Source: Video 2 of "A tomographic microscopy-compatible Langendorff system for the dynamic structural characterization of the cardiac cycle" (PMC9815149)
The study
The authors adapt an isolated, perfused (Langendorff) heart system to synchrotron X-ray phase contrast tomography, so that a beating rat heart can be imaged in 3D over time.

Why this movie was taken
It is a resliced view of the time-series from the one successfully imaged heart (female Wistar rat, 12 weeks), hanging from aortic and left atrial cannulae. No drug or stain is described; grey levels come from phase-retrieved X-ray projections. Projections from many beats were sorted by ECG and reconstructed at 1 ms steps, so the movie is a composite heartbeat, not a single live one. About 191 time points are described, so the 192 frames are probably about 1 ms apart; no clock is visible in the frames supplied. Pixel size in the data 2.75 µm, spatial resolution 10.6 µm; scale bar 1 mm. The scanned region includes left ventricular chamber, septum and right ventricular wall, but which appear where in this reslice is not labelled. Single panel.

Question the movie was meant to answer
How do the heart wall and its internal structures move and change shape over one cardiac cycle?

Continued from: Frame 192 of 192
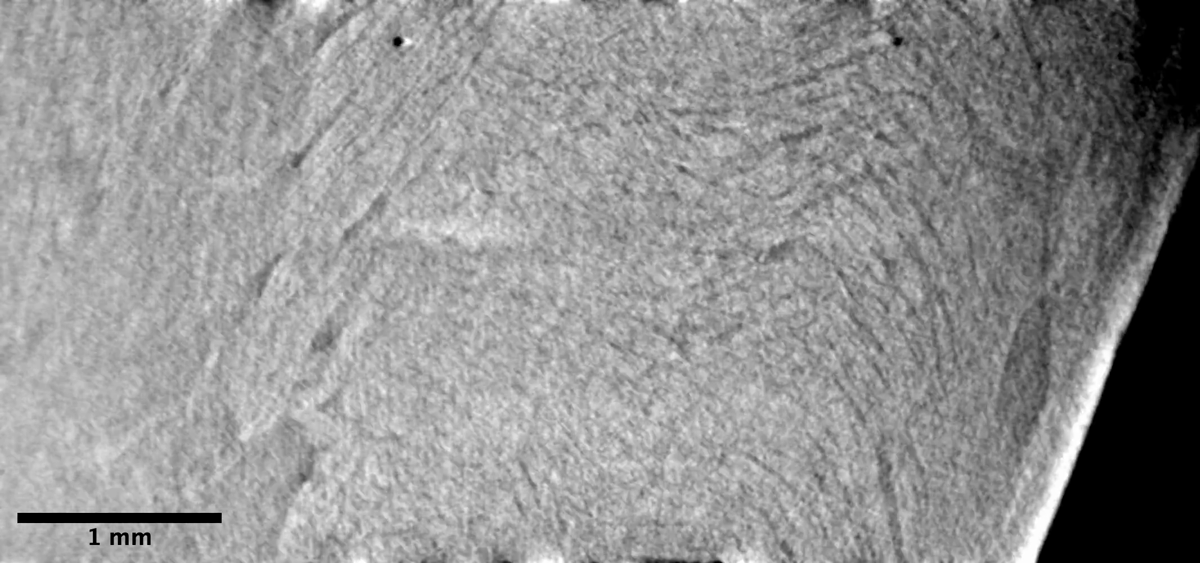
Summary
Cardiomyocytes shorten and thicken when calcium drives their myofilaments. Because their orientation rotates through the wall, the ventricle also twists, while aggregates separated by clefts can slide. In this composite beat (about 1 ms per frame), the outer surface is nearly still at first, moves inward from about frame 6, fastest around frames 37–46 (about 0.04 mm per millisecond), brakes from about 48 and pauses around 68–76. By then it has travelled roughly 0.85–1.2 mm and tilted by about 12°. Outward return begins after about frame 77–79 but regains only about a third of the travel before a pause around 120–144, when one end of the surface folds inward. A second outward stroke from about frame 145 supplies the rest and ends near the starting position by 192. A companion axial movie, moving in step, shows the ECG: its steep deflections run from about frame 180 through the peak at 192 and, in the next beat, to a trough near frame 32. The inward stroke is therefore probably systole, and the second outward stroke late diastole, with swing of the hanging heart possibly added. Myocyte aggregates pass through the section throughout, and the final layering closely matches frame 1.

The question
The movie answers partly. It shows clearly that the wall moves cyclically and unevenly: it travels and tilts inward, bends from about 63, pauses, and returns in two stages. Matching layers in frames 1 and 192 show that the reconstructed cycle closes. The deep clefts are probably the trabeculated inner surface facing a chamber, and they move broadly with the outer surface, without thickening that can be measured in this section. In rat hearts, thickening is mostly directed toward the cavity while the outer outline stays fairly stable (PMC3526796). An outer surface travelling about 1 mm therefore suggests much of this is bulk displacement, twist or whole-heart motion. In the companion axial view, a less dense space beneath the surface slides along it by more than 1 mm and back, so structures probably do cross this section. One fixed section cannot follow the same tissue, and wall thickening, sheet rotation and chamber emptying remain unproven. Tracking in the full 3D series would be needed.

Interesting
First, the return has two stages separated by a pause (about 120–144), and roughly two thirds of it comes in the second, mostly before the next steep ECG deflection. That timing suits late diastolic filling, perhaps helped by atrial contraction, but no atrial wave is distinct in the trace and pendulum swing could contribute. I am sure of the two stages and of the inward fold at one end, unsure of the cause. Atrial and ventricular pressure, and subtracting rigid motion in 3D, would separate these.

Second, clefts of opposite slant meet in a chevron around frames 52 and 148–153. Sheetlet populations of opposing orientation can lie side by side in a herringbone pattern (PMC4229618), and in isolated, perfused rat hearts such populations rearrange like an accordion between slack and contracted states (PMC3526796). Confidence that two populations coexist here is moderate; whether they change angle is unknown. 3D orientation mapping, then histology of the same region, would test whether they coexist and shear.

Third, the less dense spindle beneath the surface is clear at frames 1 and 192 but not at mid-beat (frame 91). It could be a coronary vessel squeezed by contracting muscle, but a similar subsurface space in the axial movie is still visible near peak inward displacement after sliding sideways, so leaving the plane is the likelier explanation. Whether the two are the same structure is not shown. Tracing it in 3D, with vascular contrast, and measuring its volume through the beat would decide.

